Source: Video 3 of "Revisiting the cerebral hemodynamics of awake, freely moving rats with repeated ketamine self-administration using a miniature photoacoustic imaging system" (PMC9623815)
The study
The authors mount a miniature scanning photoacoustic (PA) probe over a cranial window in awake, freely moving rats and monitor a cortical vessel, the superior sagittal sinus at bregma, before and after saline or ketamine.

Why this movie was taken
It covers rats previously trained to self-administer ketamine. Left, group 3 (saline injected); right, group 4 (ketamine, 10 mg/kg). Injection starts at the sixth minute and lasts 1 min. Excitation is at 800 nm, where blood is the main absorber; colour is PA amplitude from 0 (blue) to 1 (dark red). A, H: maximum amplitude projections over time (time runs vertically; arrow, injection). B–E, I–L: vessel cross-sections at different time points. F, M: B-scans (cross-sections) combined into a video, with a printed minute label. G, N: number of pixels in the B-scan vessel region against time (min), used as an index of cerebral blood volume; the time axis shifts during the movie. Scale bars 1 mm.

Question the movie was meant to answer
In ketamine-experienced rats, does the vessel cross-section or its pixel count change over time around a saline or ketamine injection?

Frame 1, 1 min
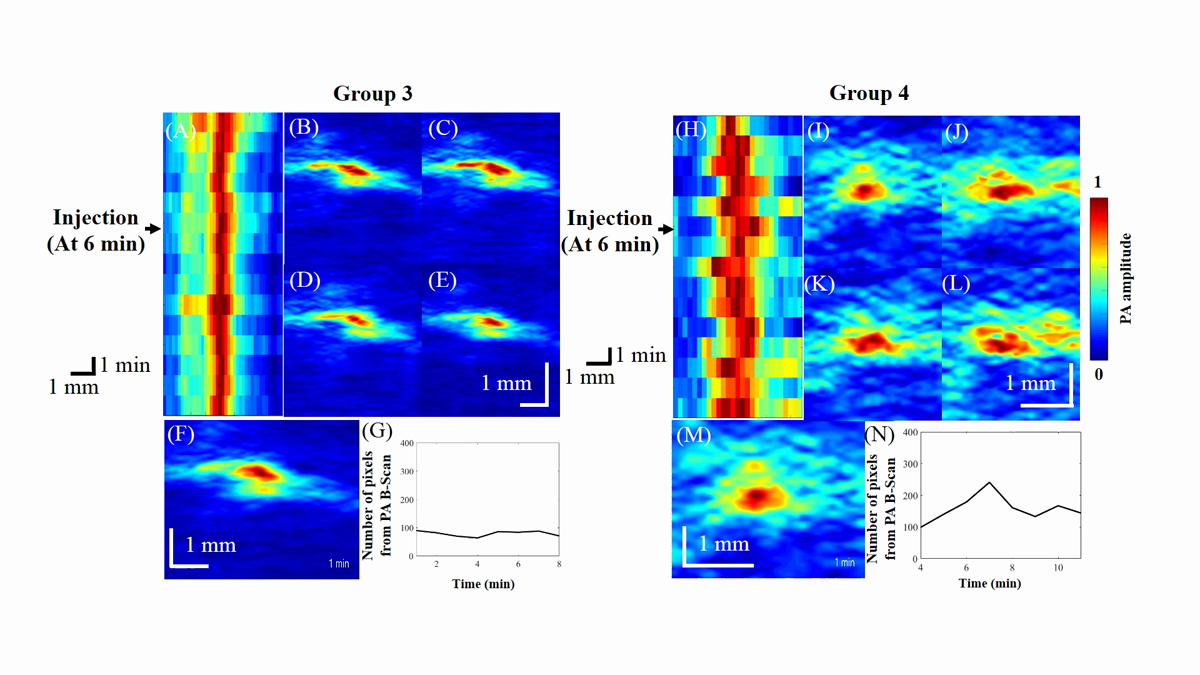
The superior sagittal sinus is the midline dural vein that collects blood from cortical veins, so its filling reflects upstream cerebral blood flow and downstream venous pressure. Any widening would probably be mostly passive, since its wall is largely fibrous dura. At 800 nm, oxy- and deoxyhaemoglobin absorb about equally, so the signal follows haemoglobin content rather than oxygenation. Each cross-section appears scaled to its own peak, however, so it shows where blood lies relative to the strongest point, not how much there is.

Ketamine blocks NMDA receptors. In awake rats, 10 mg/kg given intravenously raised cerebral blood volume within 3–5 minutes and for over 50 minutes (PMC10828511); repeated exposure may blunt or reshape that response. Saline controls for injection and handling.

Both rats are at pre-injection baseline. The saline rat's sinus has a compact, strongly absorbing core with a weaker deeper lobe and a lateral extension, perhaps a tributary vein. The ketamine rat's core is of similar size by the scale bars, although drawn about twice as wide. It sits in a more diffuse, noisier surround, making its boundary less certain.

The plots already run past the printed minute. The saline trace starts near 90 pixels and stays at roughly 65–90 through minute 8. The ketamine trace begins only at minute 4, climbing from about 100 to 180 by minute 6 and peaking near 240 at minute 7. Because that rise begins before injection, ketamine alone cannot explain it; arousal, movement or noise may contribute.

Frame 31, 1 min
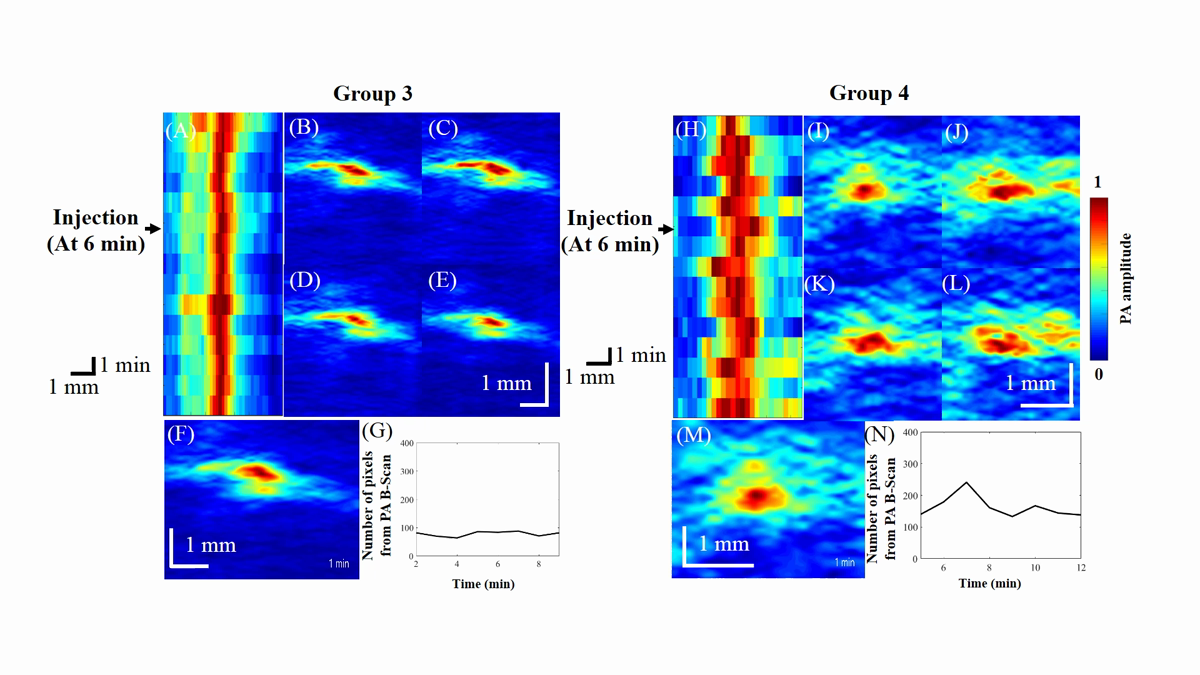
Neither sinus visibly changes: both live cross-sections still show the minute-1 baseline, and only the pixel-count traces advance, each by one minute.

The saline rat's count returns to about 80 at minute 9 after dipping near 70 at minute 8. It therefore stays within its pre-injection range, suggesting that injection and handling caused no lasting venous filling in this animal.

In the ketamine rat, the minute-7 peak coincides with the end of the injection. The count falls to about 160 by minute 8 and 133 by minute 9, rebounds to about 167 at minute 10, and settles near 138 at minute 12, close to its minute-5 value. In other work, ketamine's effects on brain blood flow usually last many minutes, so this brief surge looks more like transient arousal, a pressure change or movement, perhaps with a blunted drug response after repeated exposure. Its noisy vessel boundary also makes minute-to-minute changes in the count an uncertain measure of blood volume.

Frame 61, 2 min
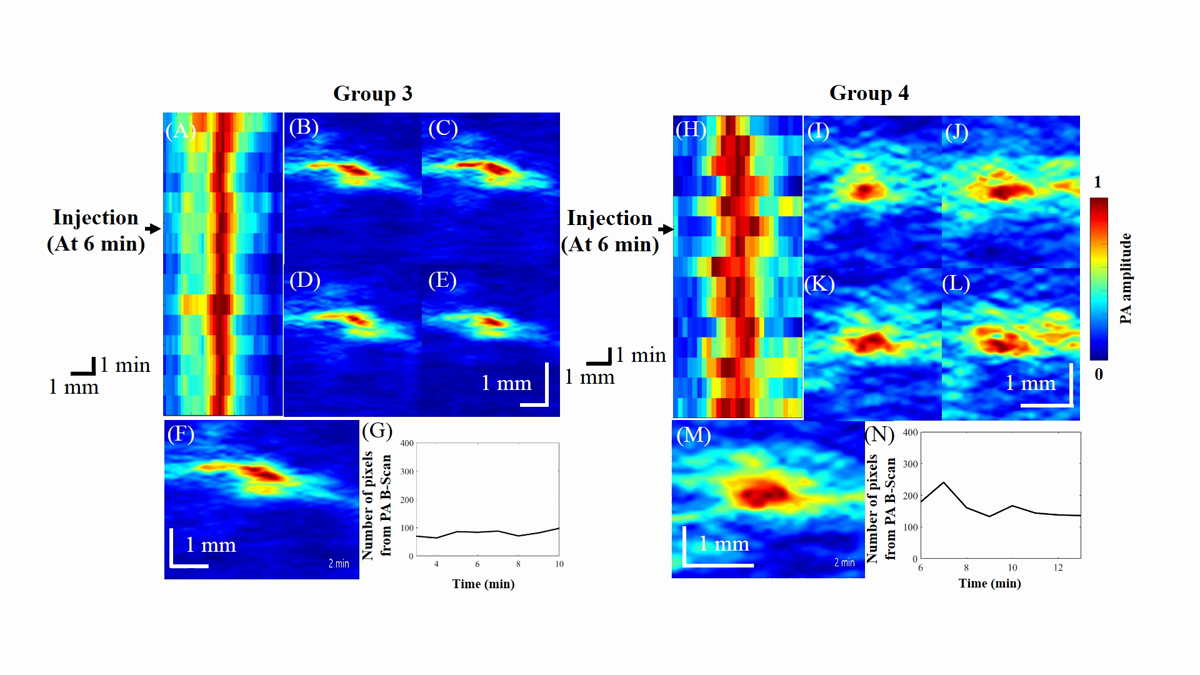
Both rats are still four minutes from injection, yet the sinus already looks different in each, so this change belongs to baseline physiology or measurement rather than drug. The ketamine rat's strongly absorbing core broadens sideways, and the weaker signal around it spreads into lateral arms. In the saline rat, strong absorption extends along the possible tributary while the deeper lobe stays weaker. In a freely moving animal, head posture, breathing and arousal could raise venous pressure or inflow and passively distend the sinus. A slight shift of the probe's imaging plane could mimic this by cutting the vessel nearer a tributary junction.

The saline count reaches about 98 at minute 10, slightly above its earlier range, so my statement that it stayed within that range no longer holds, though the rise is small. The ketamine count stays near 137 through minute 13, which supports a brief surge rather than sustained filling. Baseline variability this large makes a single post-injection peak weak evidence for a drug effect.

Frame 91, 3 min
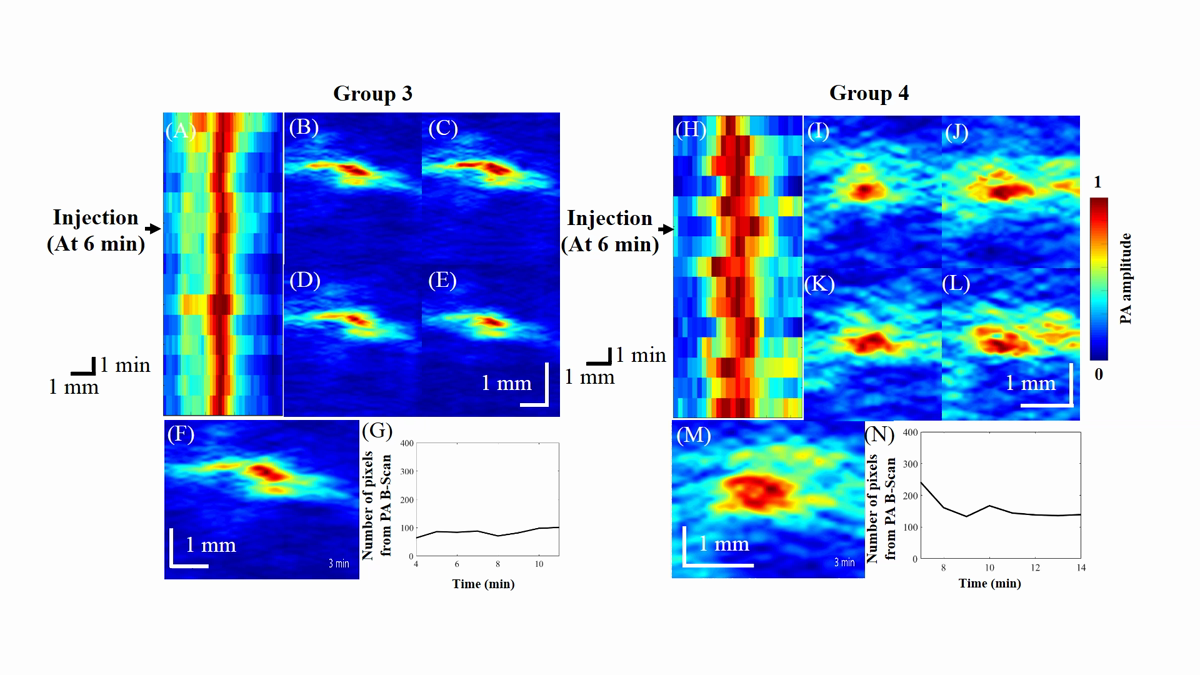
Both sinuses keep changing shape three minutes before injection, so baseline filling or sampling is already unstable without drug. In the ketamine rat, the lateral arms fade, partly reversing the last change, but the core itself keeps enlarging: its strongly absorbing part covers about a third more area, becomes rounder and patchier, and weak signal appears in a band above it. In the saline rat, absorption along the possible tributary weakens while the core stays strong and the deeper lobe remains distinct. Rapid shifts in venous pressure with posture or breathing could do this, but a lateral arm that comes and goes probably owes more to small movements of the imaging plane past a tributary.

The saline count holds near 100 through minute 11, so its rise from about 70 at minute 8 is a modest drift that needs no drug. The ketamine count stays near 139 through minute 14, showing no delayed increase in this index so far, seven minutes after the injection ended.

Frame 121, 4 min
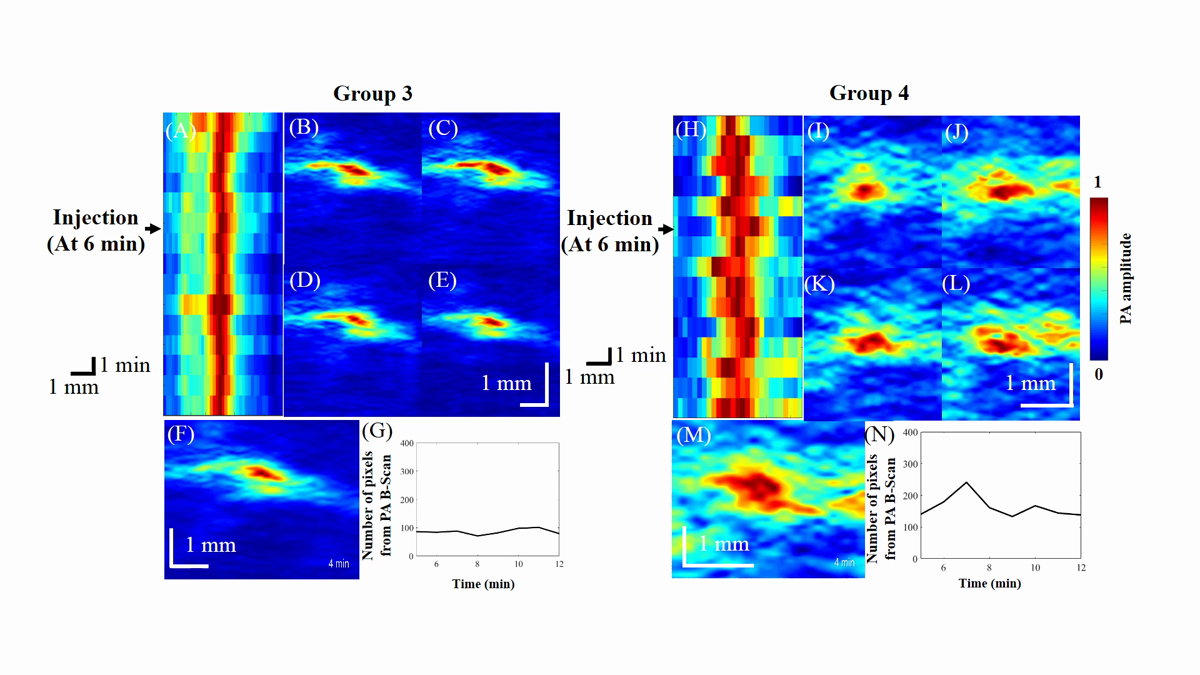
Two minutes before injection, the two sinuses change in opposite directions, so baseline variation is still large without any drug. In the saline rat, the strongly absorbing core shrinks and the deeper lobe weakens: the area above 60% of the peak falls from about 0.6 to 0.3 mm². In the ketamine rat, that area grows from about 1.0 to 1.4 mm², the core becomes irregular, and a lateral arm reappears as the band above it fades. Venous filling may have changed, but each section is scaled to its own peak, so a stronger or weaker peak could also alter the apparent area. An arm that returns after fading fits repeated sampling of a fixed tributary better than growing dilation.

The time projections do not settle this. The ketamine rat's projection shows a narrower core without the far arm at minute 4, unlike its live section. The saline rat's projection repeats several rows and does not follow the order of its live sections, so its straight core is not independent evidence of a steady vessel.

The saline count falls to about 80 at minute 12, so the rise I called a drift was only a fluctuation. The ketamine plot has looped back and adds no later data. Its minute-4 count is only about 100 although the live cross-section looks broad, so the count may not track apparent vessel size closely.

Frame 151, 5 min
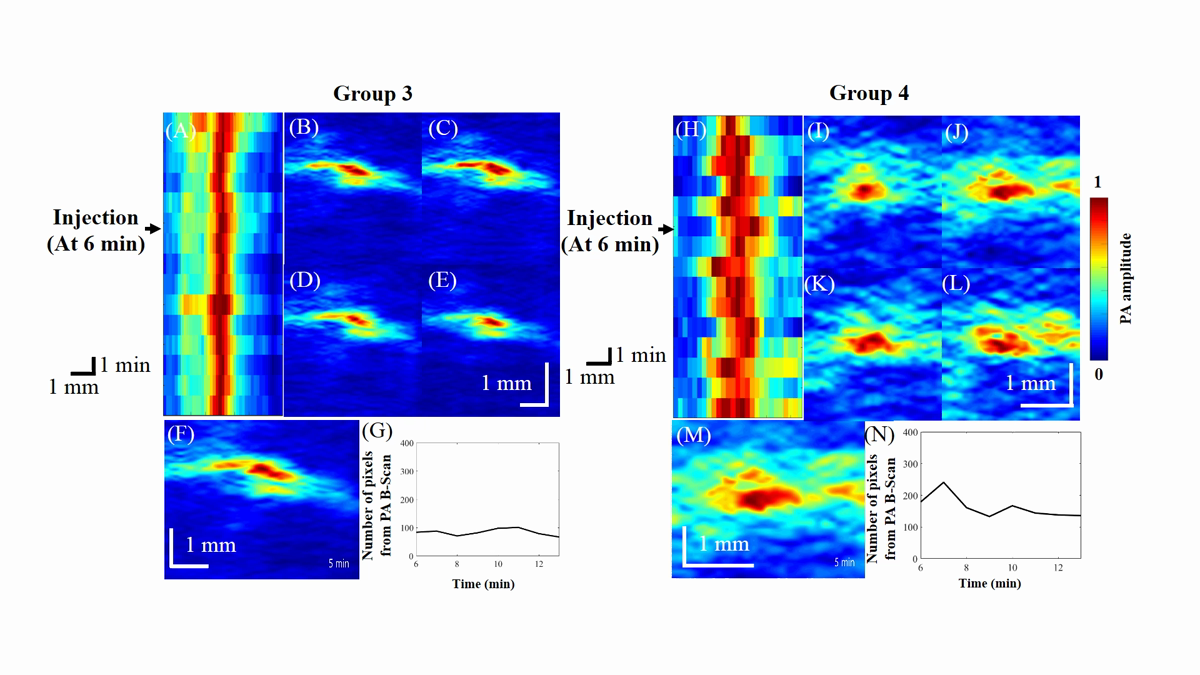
In the last sample before injection, each sinus reverses its minute-4 change, so the baseline is still fluctuating without any drug. In the saline rat, the strongly absorbing core enlarges again, and both the possible tributary and the deeper lobe strengthen; the area above 60% of the peak returns from about 0.3 to 0.7 mm². In the ketamine rat, the irregular core contracts into a flatter, more compact patch, while weaker signal persists above and beside it. A real change in venous filling through posture or breathing is possible, but a small shift of the imaging plane or a change in the peak to which each section is scaled fits equally well.

The ketamine rat's plotted count rises from about 100 to 140 between minutes 4 and 5, although its bright core shrinks. If plot and image share a clock, this strengthens the doubt that the count tracks vessel size; it may include the diffuse surround. The saline count falls further, to about 67 at minute 13, near its minute-8 low, showing no sustained post-saline increase. The replayed ketamine trace adds nothing new.

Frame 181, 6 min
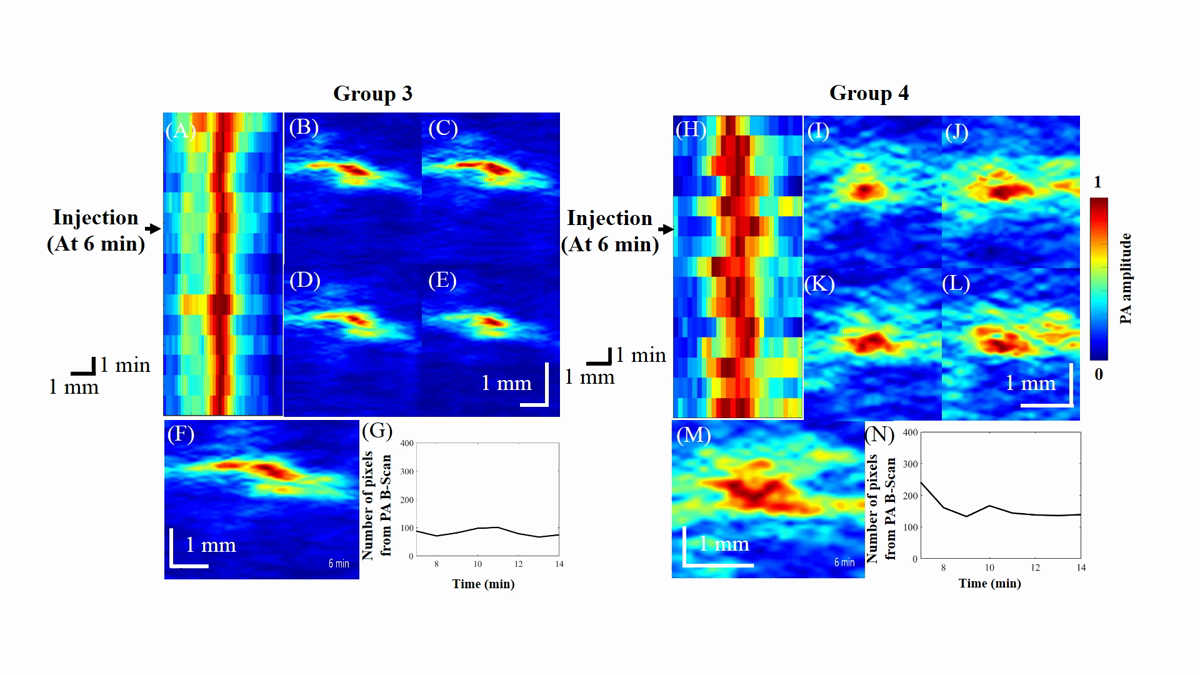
As injection begins, both sinuses spread over a wider section, but the ketamine rat changes far more in shape. Its compact core becomes a broad, branching patch, while weaker arms spread above and to both sides. In the saline rat, strong absorption extends modestly along the possible tributary, and the deeper lobe strengthens. Because both rats change in the same direction, arousal or infused fluid could contribute, probably by raising inflow or venous pressure and passively distending the sinus. Ketamine may just be starting to act, but one sample per minute cannot separate its onset from injection effects, and a shifted imaging plane could also add side branches.

The ketamine rat's plotted count rose from about 140 at minute 5 to 180 at minute 6, in step with this broader section. Yet the section is hardly larger than at minute 4 (about 1.5 against 1.4 mm² above 60% of the peak), when the count was only about 100, and the minute-6 row of the time projection lacks these arms. My doubt about the count therefore stands. Its later count remains near 139 at minute 14, while saline's recovers slightly to about 75, so neither trace shows lasting filling.

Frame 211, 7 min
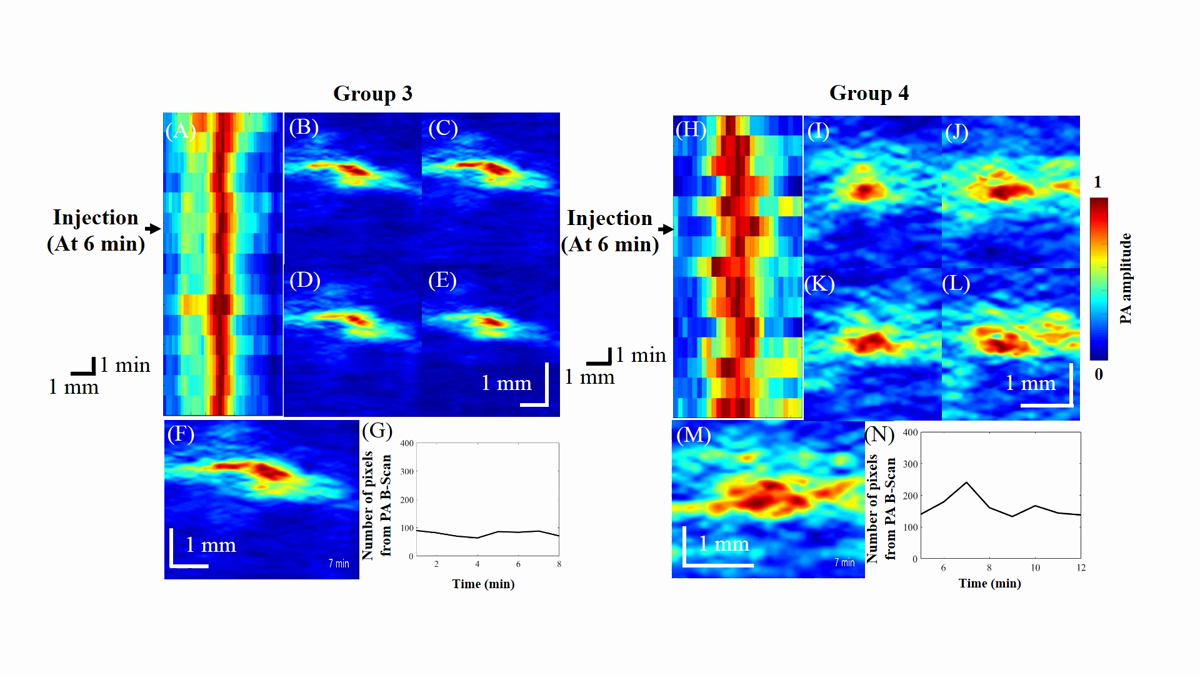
As the one-minute injection ends, the ketamine rat's sinus changes shape without clearly growing. The branching patch flattens into a broad core with arms reaching to both sides, while the signal above it weakens, and the area above 60% of the peak stays near 1.4–1.5 mm². Yet its plotted count jumps from about 180 to its peak near 240, a third higher, so the live section does not show the growth the count reports. The index may include the lateral arms and diffuse surround. Early ketamine-driven inflow, arousal or raised venous pressure could be filling the sinus and its side branches, but the imaging plane may also have shifted along a tributary, and the minute-7 row of the time projection shows a narrower vessel without the arms.

The saline rat's core thickens modestly, with strong absorption persisting along the possible tributary. This is its broadest section so far, while its count stays near 85–90. Its replayed trace dips to about 65 at minute 4 and recovers by minute 5, matching the earlier shrinkage and re-enlargement, but it also fell from about 90 to 83 as the section broadened between minutes 1 and 2. The count is therefore only a loose guide in this rat too, and shows no clear response to saline.

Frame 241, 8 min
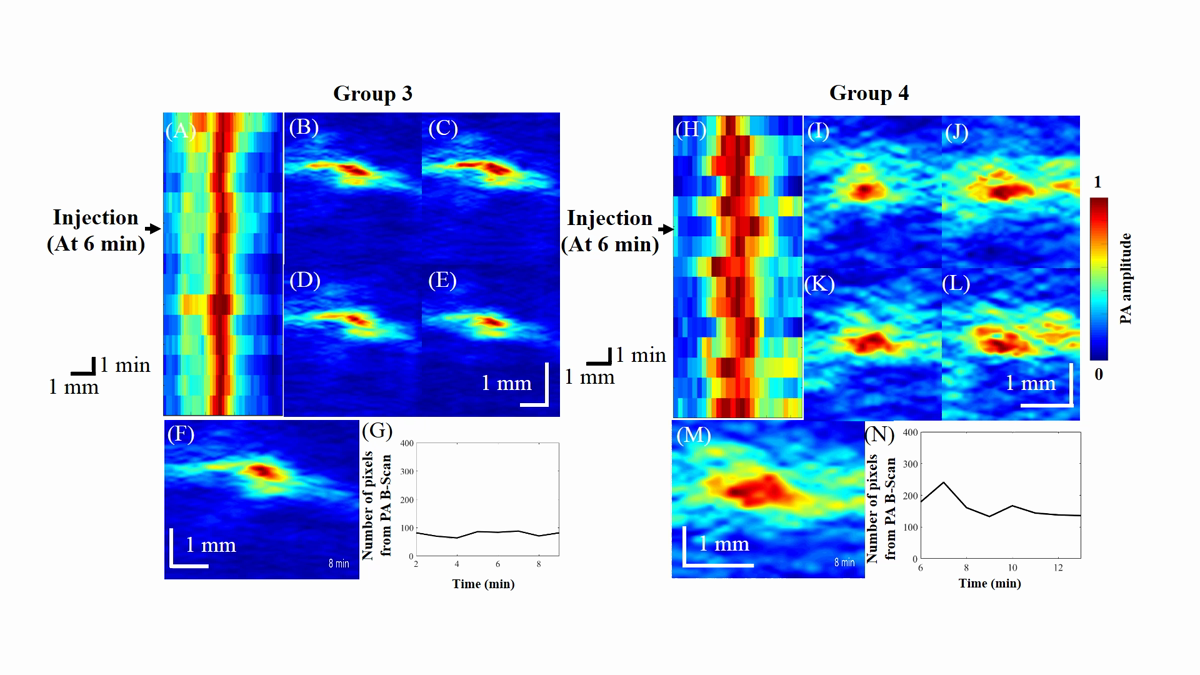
One minute after the injection ended, the bright section contracts in both sinuses, so the ketamine rat's surge is already receding. Its lateral arms largely lose their strong absorption and its broad core draws into a more compact patch, although weaker signal still surrounds it; the area above 60% of the peak falls from about 1.4 to 1.1 mm². The count falls with it, from about 240 to 160, below its minute-6 value of about 180. Image and count agree in direction here, which fits a peak that included the side branches as well as the core.

The saline rat's section halves, from about 0.8 to 0.4 mm², as its core shrinks and absorption along the possible tributary weakens, and its count slips from about 88 to 72. This shared fall fits arousal or infusion-related venous pressure subsiding, letting a passively distended sinus empty, but the two rats could also be fluctuating independently. Loss of side branches again allows for a shifted imaging plane, and a stronger peak would also make each scaled section look smaller. A brief ketamine effect remains possible, but so rapid a decline argues against sustained drug-driven filling in this animal.

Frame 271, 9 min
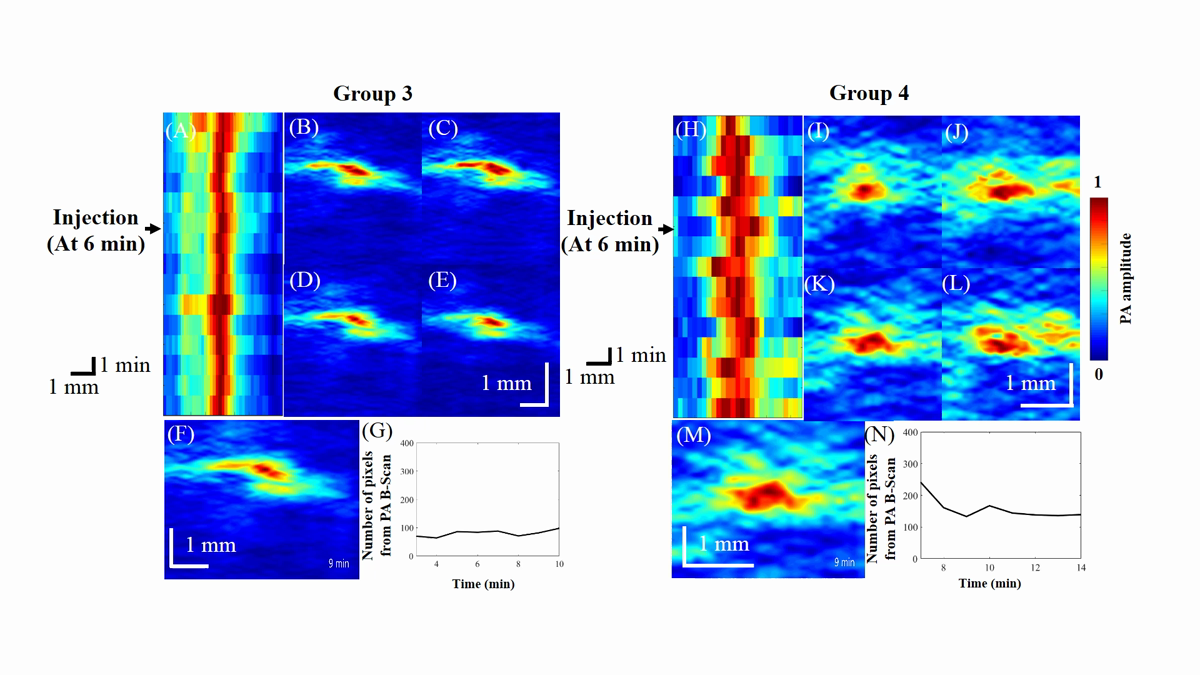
Two minutes after injection ended, the two sinuses move apart: the ketamine rat's section keeps contracting while the saline rat's expands again. In the ketamine rat, the core tightens into a smaller patch and the surrounding signal weakens, as the count falls from about 160 to 133, below its minute-5 value of about 140. The surge has therefore returned to within the pre-injection range. In drug-naive awake rats, the same intravenous dose raised cerebral blood volume to a peak at 3–5 minutes and for over 50 minutes (PMC10828511), so the drug is probably still active and this fall comes earlier than expected. A blunted vascular response after repeated exposure is possible, but one rat cannot show it, and a large draining sinus need not follow tissue blood volume.

In the saline rat, strong absorption returns along the possible tributary, the core stretches toward the deeper lobe, and that lobe strengthens, while the count recovers from about 72 to 83. This weakens my minute-8 idea of a shared infusion or arousal effect subsiding; independent changes in venous filling or imaging plane fit better.

